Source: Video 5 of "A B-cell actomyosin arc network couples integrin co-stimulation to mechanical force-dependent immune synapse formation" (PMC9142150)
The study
The authors use super-resolution imaging of mouse B cells, with cytoskeletal perturbations, to ask whether the actin cytoskeleton has a specific role when the integrin LFA-1 is engaged by its ligand ICAM-1 alongside B-cell receptor stimulation.

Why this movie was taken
It shows A20 cells, a mouse B lymphoma line, alongside the paper's primary B cells. Cells sit on glass coated with anti-IgG (stimulates the receptor) and ICAM-1, and are imaged live by TIRF-SIM, which shows the face against the glass. The paper calls the outer, medial and central zones of this contact dSMAC, pSMAC and cSMAC. Left (5A): GFP-F-Tractin, an F-actin reporter, in white; every 1.5 s for 120 s. Right (5B): a different cell, GFP-F-Tractin in green and myosin 2A (M2A) in magenta, tagged with mScarleti at its N-terminus by CRISPR; every 3 s for 120 s. Clocks read min:s; the panels have different frame intervals, and the right panel is blank in the last frame. Scale bars 5 µm.

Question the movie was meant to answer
How are F-actin and myosin 2A arranged across the contact face of these cells, and how do they change over time?

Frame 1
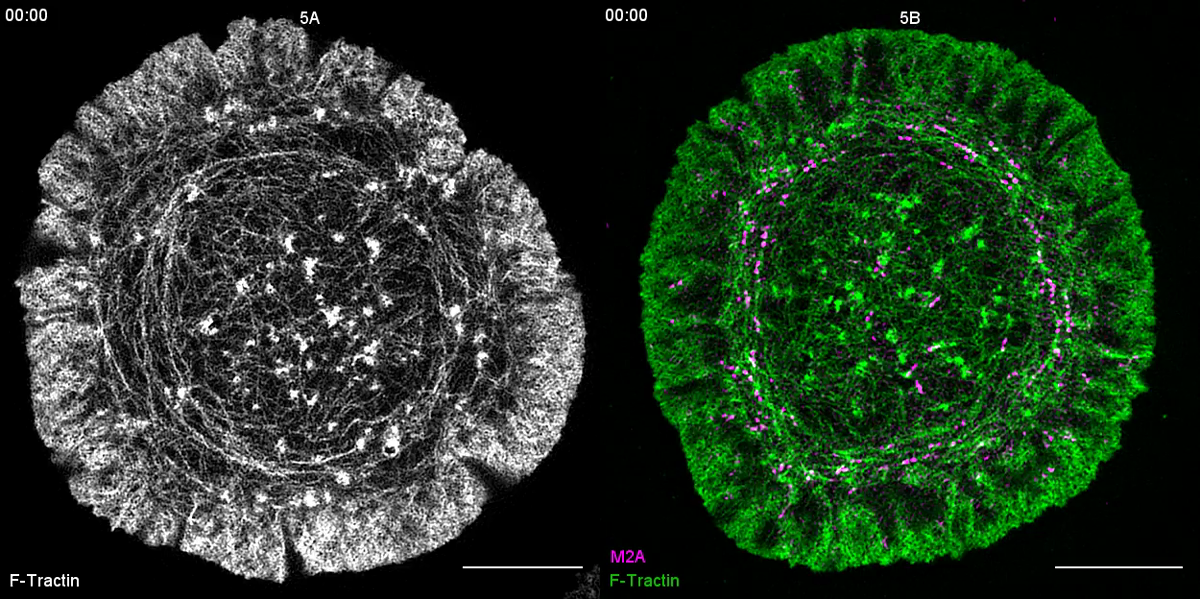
Each A20 cell has spread against a surface that mimics an antigen-presenting cell: anti-IgG triggers its B-cell receptors while ICAM-1 engages LFA-1. In T-cell synapses, Arp2/3 builds a branched network at the outer edge, formins make linear filaments that become contractile arcs, and retrograde flow with myosin 2A contraction carries receptor clusters inward. The movie asks whether B cells given ICAM-1 organise and move actin similarly.

Both cells are already fully spread, roughly 20 µm or more across, with a mature radial pattern. F-Tractin reports a dense, fine meshwork in the lobed outer rim (dSMAC), probably Arp2/3-built and pushing on the membrane. Inside it, in the pSMAC, long filaments curve around the contact as concentric arcs. The centre (cSMAC) is not actin-free: it holds a sparse filament mesh and bright actin foci, whose nature this frame cannot settle.

Myosin 2A is concentrated along the arcs, in rows of spots following the actin, as expected if it contracts them circumferentially. Some spots look paired or rod-like, consistent with bipolar filaments whose N-terminal tags mark the heads at each end. A few also lie in the rim and centre, so myosin is enriched in the arcs, not confined there. Flow and contraction cannot be judged from one frame.

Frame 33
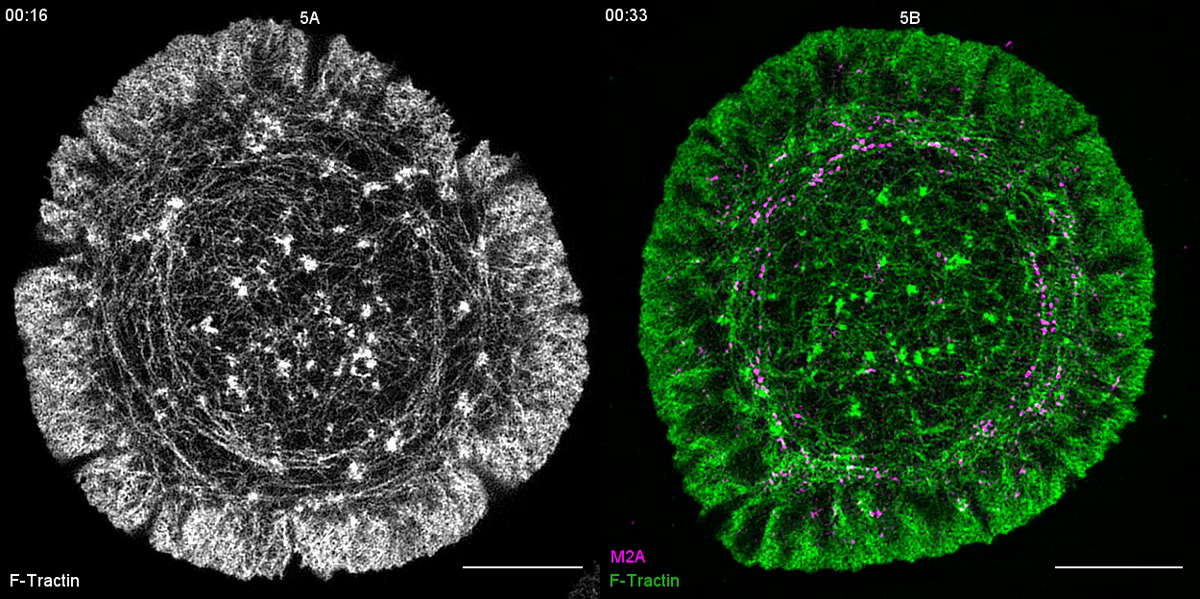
Actin streams inward from the edge in both cells, which is how the three zones persist while their contents change. The dSMAC meshwork moves centripetally at about 75–100 nm/s all around the contact, the pSMAC arcs at about 10–20 nm/s, and the cSMAC mesh hardly at all. A mean near 88 nm/s is reported in T-cell synapses (PMC2912367). The footprint does not shrink, so assembly at the membrane, probably by Arp2/3, must match the flow. In the F-Tractin cell one cleft partly fills while another deepens, suggesting that edge assembly pauses and restarts locally.

Myosin 2A rides this flow. Rim spots on the left flank travel about 2 µm to the arcs within some 20–25 s, then slow as they join. Rows already on the arcs drift inward at the speed of the actin. The lower arc loses its continuous row of spots by about 00:18–00:33, while the upper-left arc gains a denser chain, so loading differs along the ring.

Central actin foci persist or change shape, mostly without myosin, so they are probably not contractile clusters.

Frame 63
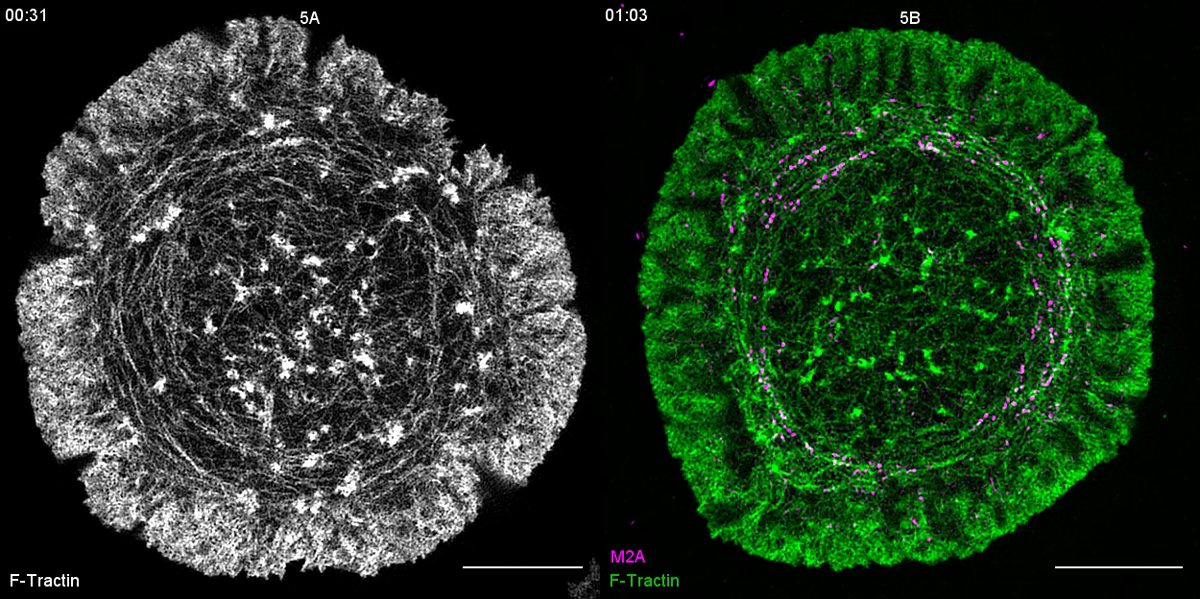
The contractile ring is being renewed from its outer side as older arcs move inward. In the myosin cell, the ragged lower-left bundle, with its several irregular rows of myosin 2A, becomes a smoother curved arc strung with spots as it shifts inward by a few tenths of a micrometre. Straightening is what circumferential tension would produce, although new filament assembly could look the same. The bare lower arc regains myosin between about 00:39 and 00:57, but as a new row several tenths of a micrometre outside the lost one, which then drifts inward. This is replacement rather than refilling of the same arc. The upper-left chain likewise moves inward and a second, parallel row forms outside it.

Spots in the lower rim become fewer, consistent with inward delivery, though myosin signal also fades everywhere, probably by bleaching.

The F-Tractin cell's sharp inner ring gives way to more dispersed filaments over 15 s. Its rim actin arrives several times faster than the arcs carry actin away without becoming denser there, so much of it is probably disassembled at the dSMAC–pSMAC border. Central foci change shape and position, still mostly without myosin.

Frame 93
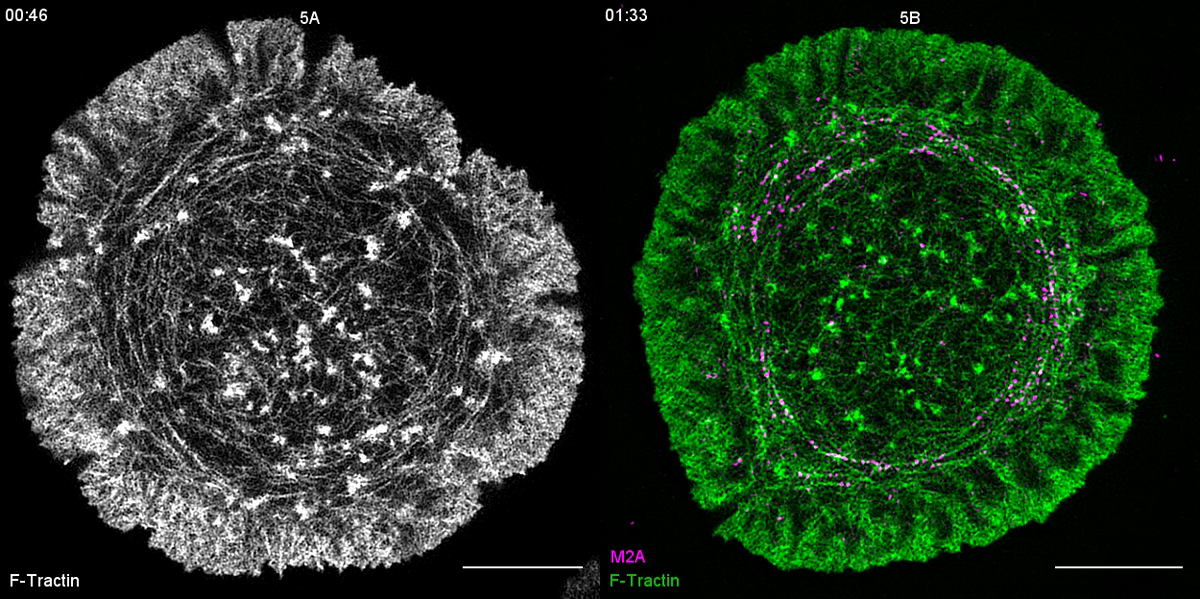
Myosin-loaded arcs travel inward while the ring as a whole holds its size. On the right flank of the myosin cell, the outer of two myosin 2A rows moves in by about 0.5–0.6 µm over 30 s, close to 20 nm/s. It closes on an inner row that moves much more slowly and partly fades. The two rows therefore draw together because flow decelerates toward the centre and the oldest myosin is lost there, not only because neighbouring arcs are pulled together. Lower on that flank, spots crowd into an irregular patch by about 01:12, then loosen into rows by 01:33. The mean arc radius barely changes, so contraction of individual arcs is offset by new arcs arriving from outside.

The dSMAC keeps streaming inward at about 75–85 nm/s in both cells. In the F-Tractin cell, the left and lower-right clefts largely fill while a cleft at the top opens. Protrusion, probably Arp2/3-driven, repairs the edge without visible change in the arcs behind it.

In the myosin cell, elongated central foci shrink or break into smaller ones, still mostly without myosin, so their turnover probably reflects local actin assembly and disassembly.

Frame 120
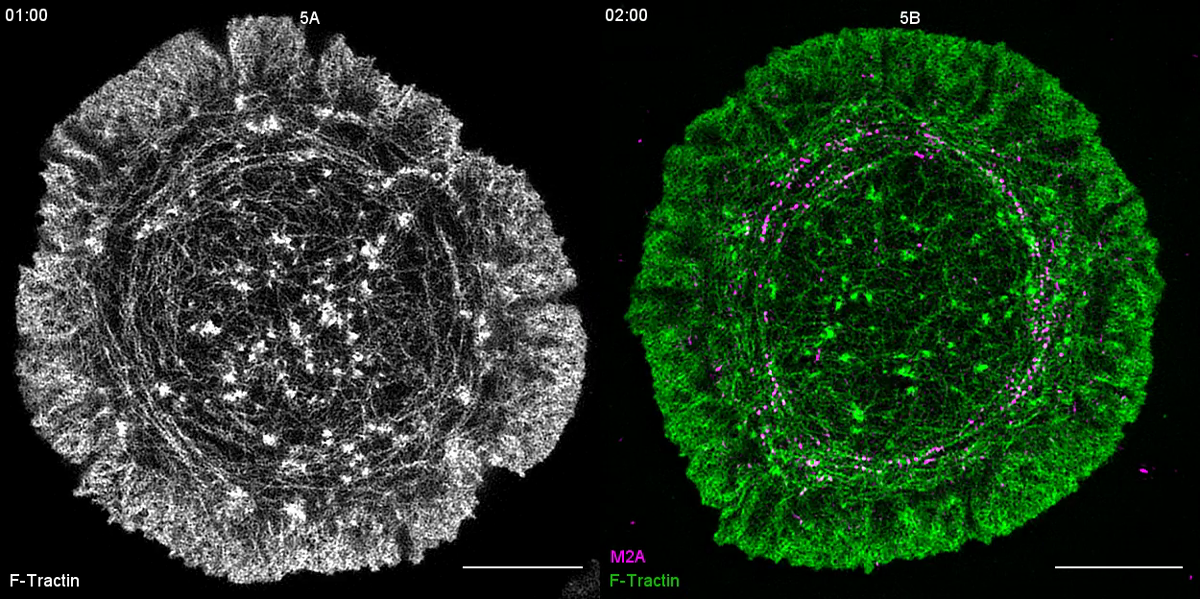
The arcs consolidate as they move centripetally. In the F-Tractin cell, scattered filaments on the right flank gather within about 14 s into a sharper arc that advances inward at about 16 nm/s, and the lower-left arcs become thicker. A compact actin focus in the right pSMAC loosens, lines up along the arcs and partly disperses, with its remnants lying about half a micrometre nearer the centre. It may be drawn into the arcs under tension, but disassembly beside new filament growth would look similar.

In the myosin cell, the irregular myosin 2A spots on the lower-right flank line up into smoother curved rows, while more spots load at the lower-left corner, outside the existing arc. Rows keep moving inward at about 10–15 nm/s with the actin, yet the ring does not clearly narrow, so new loading at the outside replaces what moves in. New actin foci appear beside the upper-right arcs, largely without myosin, so foci also form outside the centre.

The dSMAC meshwork still flows inward at about 75–85 nm/s in both cells, and rim clefts open and close without reshaping the arcs.

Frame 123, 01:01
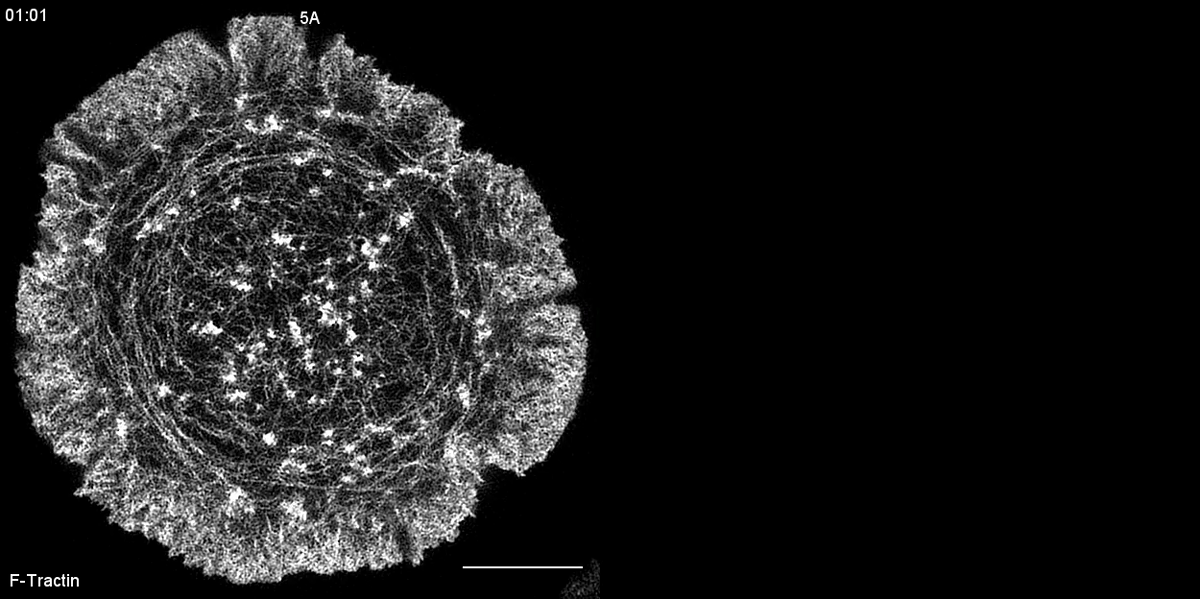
Even in this single 1.5 s step, the dSMAC meshwork of the F-Tractin cell moves inward by about 0.11 µm, while the pSMAC arcs move only about 0.02 µm and the centre essentially not at all. The rim clefts, arcs and nearly all bright foci keep their shape, so their remodelling takes several to tens of seconds, but the network that builds the rim is never still. At this speed the meshwork crosses the rim, about 2.5 µm wide, in roughly half a minute, so the dSMAC has been renewed about twice since the recording began. The myosin cell's recording has ended, so its blank panel says nothing about myosin 2A.

Overall, the A20 contacts maintain a dense dSMAC meshwork flowing rapidly inward, slower concentric pSMAC arcs enriched in myosin 2A that move with the actin, and a sparser, nearly immobile centre with mostly myosin-poor foci. This fits a contractile ring held near steady state, with new arcs added at its outer side as old ones disappear inside. The movement is measured directly; the force behind it is not.

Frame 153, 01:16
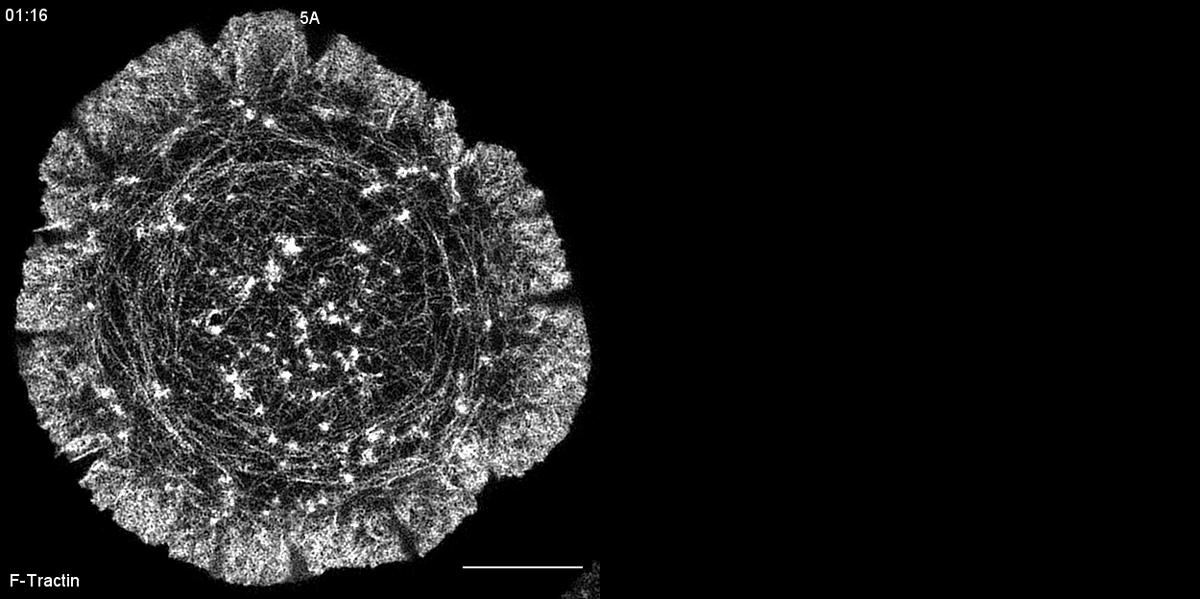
Actin foci where the dSMAC meets the pSMAC break up in place while the arcs slide inward past them. Two large foci at the base of the lower rim fragment over about 15 s with little inward travel, although neighbouring arcs advance by about 0.2–0.3 µm. Local disassembly is therefore likelier than delivery into the ring, and the foci are probably held by the membrane or the substrate rather than by the flowing arcs. On the right flank, a focus outside the sharp arc thins and disperses while a second, parallel arc becomes clear beside it. Its filaments may be drawn into the arc, or the arc may be formin-built and unrelated.

Central foci also turn over: one cluster breaks up while another, higher in the cSMAC, enlarges.

At the edge, dense meshwork largely fills the lower-right cleft, while narrow clefts open or deepen at the bottom, left and upper right. Thin actin spikes appear in two left-hand clefts, either small filopodia or fibres left by local retraction. The rim keeps flowing inward at about 80 nm/s while the contact keeps its size, again fitting balanced assembly and turnover.

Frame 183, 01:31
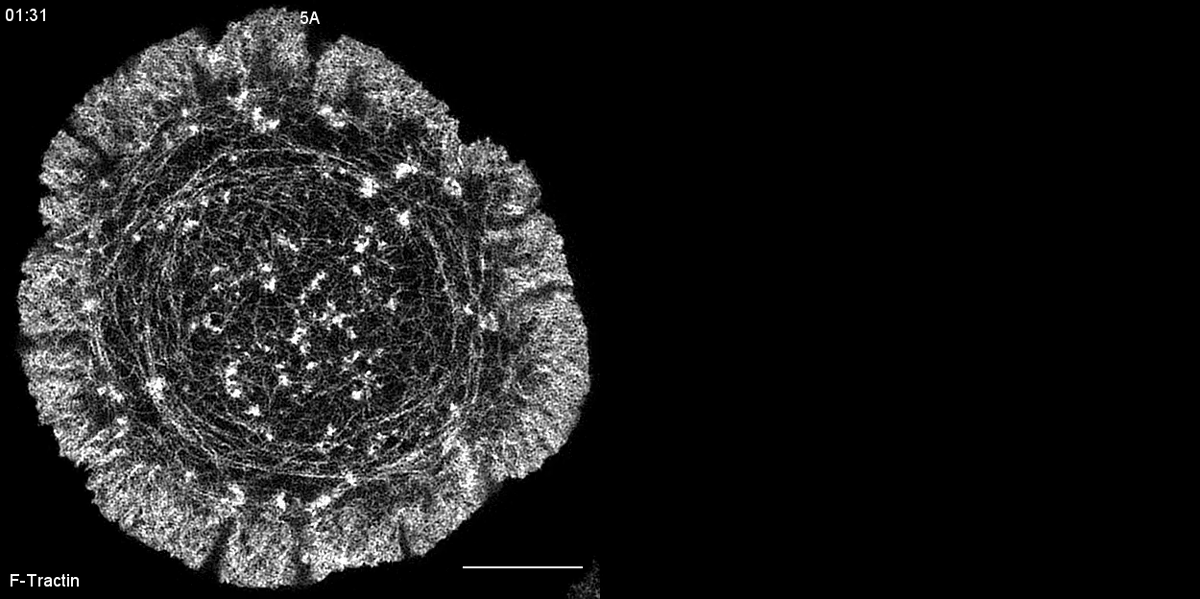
Actin foci assemble at the boundary between dSMAC and pSMAC while arcs keep moving inward beside them. Along the lower boundary, small scattered foci give way to several larger ones by about 01:25, and foci beneath the upper rim also enlarge. Local branched assembly or gathering of existing actin could each explain this. Over the same seconds, an outer arc sharpens on the left flank and drifts inward at about 20 nm/s, and the parallel arcs on the right become more distinct, probably through filament bundling or formin-driven growth.

At the lower left, several arcs converge on a bright focus that stays in place, as an anchored or crosslinked node might; its stillness stands out because the arcs around it move. In the cSMAC the large upper cluster breaks down within seconds, while a small actin ring persists, so foci differ in lifetime.

Dense meshwork fills the spiked lower-left cleft as bottom clefts deepen. Each cleft is probably a stretch where edge assembly has paused while the inward flow continues. The contact keeps its size and the arc zone does not clearly narrow.

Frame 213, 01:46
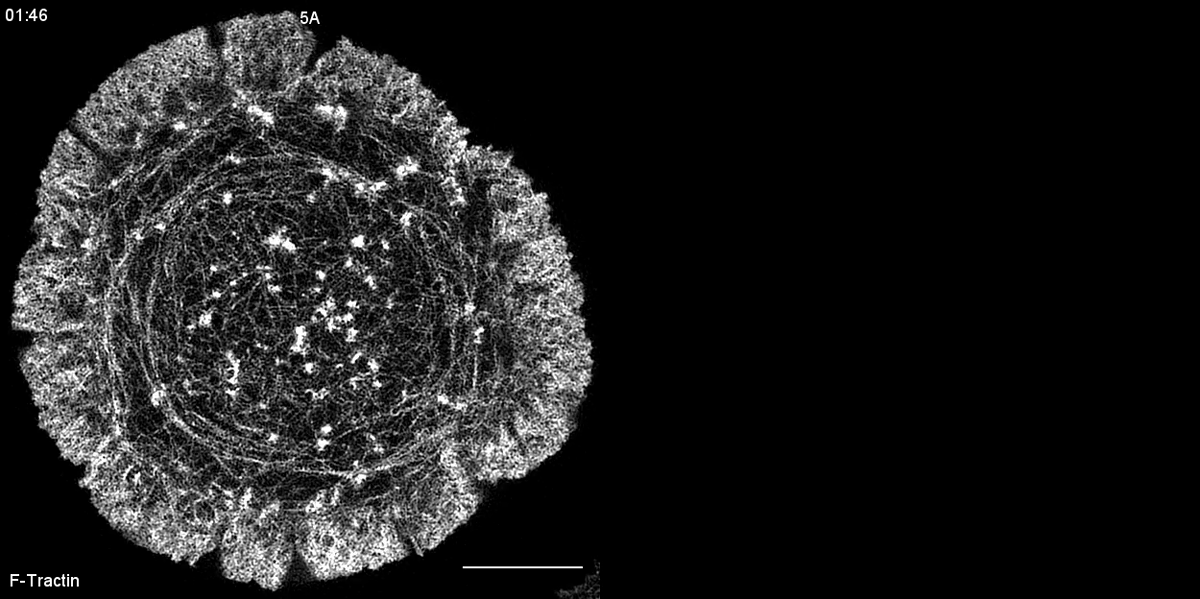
Actin arcs on the left flank gather into thicker bundles as the centripetal flow carries them inward. The outermost arc shifts by about 0.3–0.4 µm over 15 s, roughly 20 nm/s, while looser filaments inside it merge into a distinct second arc. The inner filaments move at about half that speed, so arcs bunch together as they slow, which may help build the bundles. The rim beside them does not retreat and its own meshwork flows inward three to four times faster, so the shift is not whole-cell shrinkage. Push from the rim and myosin contraction could both drive it; myosin is not imaged here. The bright node on the inner arc hardly moves, supporting an anchor.

Foci again differ by site: those at the lower rim fragment, two under the upper rim broaden, and one on the upper-right arc flattens along it. In the cSMAC, the small actin ring becomes a compact focus beside an actin-poor hole, and the upper cluster re-forms.

The upper-left lobe fills out as clefts sharpen around it.

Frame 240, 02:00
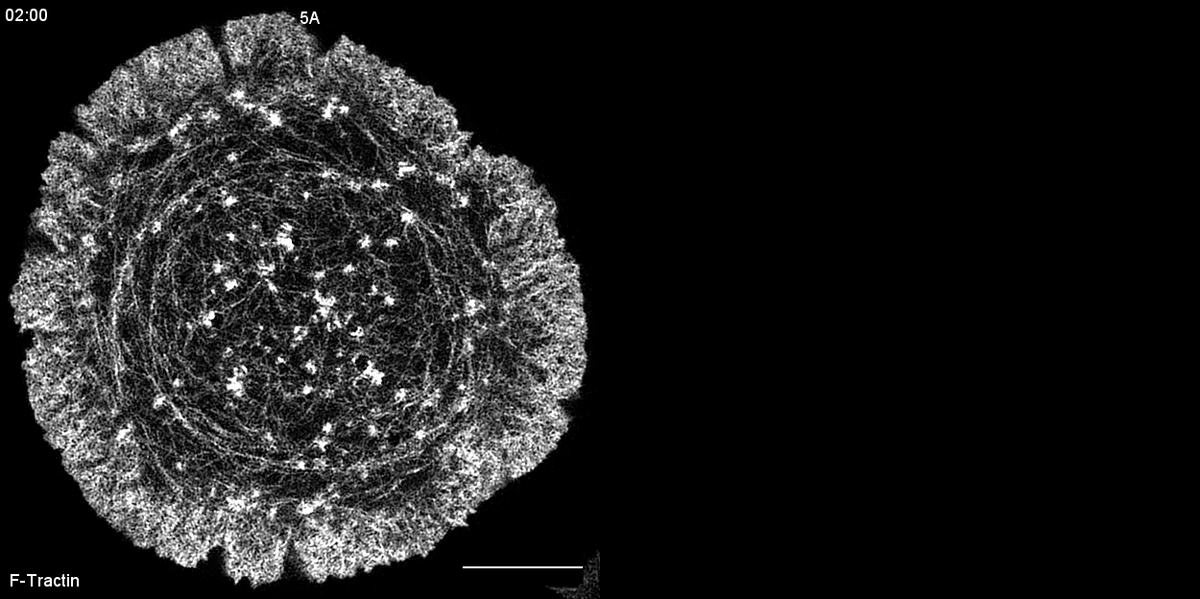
The cell ends the recording still flowing inward and swapping parts within a stable layout. At the lower-right edge, dense dSMAC meshwork fills the broad cleft between two lobes within about 10 s, leaving a smooth margin. A new cleft opens one lobe higher by about 01:52, deepens, then partly closes. Protrusion, probably Arp2/3-driven, and retraction thus alternate along neighbouring stretches of rim.

Behind this edge, several pSMAC bundles become distinct at about 01:52–01:57, then loosen, leaving foci strung along thinner filaments. Bundling is therefore reversible; disassembly or lost crosslinking could each explain the loosening.

In the cSMAC, scattered foci consolidate: small ones at the lower right become one large focus and a left-hand column becomes a compact one. Merging and local assembly look alike here.

On the left flank, the outer arc advances a further 0.2–0.4 µm, so the inward flow is sustained, if slightly slower in places. One inner arc on this flank can be followed for the whole two minutes, from about 8 to 6 µm from the centre. With footprint and arc zone nearly unchanged, new arcs at the outside must balance loss inside, not net constriction.

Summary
A20 cells on anti-IgG and ICAM-1 hold a broad contact in which a dense dSMAC actin meshwork surrounds concentric pSMAC arcs and a sparser cSMAC mesh with bright foci. Actin flows inward continuously, at about 75–90 nm/s in the dSMAC, slowing to 10–20 nm/s in the arcs and nearly zero in the cSMAC. Both footprints stayed within about 2% from 00:00 to 02:00, so edge assembly, probably Arp2/3-driven, must balance the flow. The rim is renewed roughly every half minute.

Myosin 2A moves with this actin. Early on, rim spots travelled to the arcs in 20–25 s and slowed there, and rows then drifted inward at 10–20 nm/s. The lower arc lost its myosin row by 00:33 and gained a new one further out by 01:03; on the right flank an outer row closed on a slower inner one by 01:33. In the F-Tractin cell one arc could be followed from about 8 to 6 µm from the centre over two minutes. The ring did not clearly narrow, so new arcs form outside as old ones disappear inside. In T-cell synapses formins build such arcs and myosin 2 organises them (PMC5560663); force was not measured here.

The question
The movie answers both parts. F-actin forms a dense dSMAC meshwork, circumferential pSMAC arcs and a sparse cSMAC mesh with foci (both cells, 00:00). Myosin 2A is enriched along the arcs, often in rows of spots, with fewer spots in the rim and centre (myosin cell, 00:00 and 01:03).

Over time, actin flows centripetally at two speeds, fast in the rim and slow in the arcs (both cells, throughout), and myosin rows move at the speed of the arcs (myosin cell, 00:00 to 02:00). The zones persist while arcs, foci, rim clefts and myosin rows are replaced. Net constriction is not seen, and the movie cannot separate myosin pulling from push by rim actin. With one cell per recording and no ICAM-1-free control, it cannot show that ICAM-1 causes this pattern.

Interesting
1. Bright actin foci form and break up in the cSMAC and at the dSMAC–pSMAC boundary, largely without myosin 2A in the myosin cell, and most boundary foci stay in place while arcs slide past. In B cells on antigen-bearing membrane sheets, similar foci are Arp2/3-built, help antigen uptake and barely need myosin activity (PMC6917489). The turnover and stillness are fairly certain; identity here is unknown. Test: image Arp2/3, clathrin, vinculin and antigen, and acutely inhibit Arp2/3.

2. One stretch of arc loses its myosin 2A and is replaced by a newly loaded arc further out, while other stretches stay loaded. This suggests local control of myosin filament assembly where arcs form, perhaps by RhoA signalling. I am fairly sure of the replacement, less of the cause. Test: image a RhoA sensor with myosin 2A, and inhibit Rho kinase.

3. Rim clefts open and fill without obviously reshaping the arcs behind them, although the rim streams toward those arcs. Flow slows several-fold at the border without actin becoming denser, so much of the rim actin is probably disassembled there, which could insulate the arcs from the edge. I am fairly sure of the speeds, less of the disassembly. Test: track single-molecule actin lifetimes across the border, then inhibit Arp2/3, formins, cofilin or myosin separately.

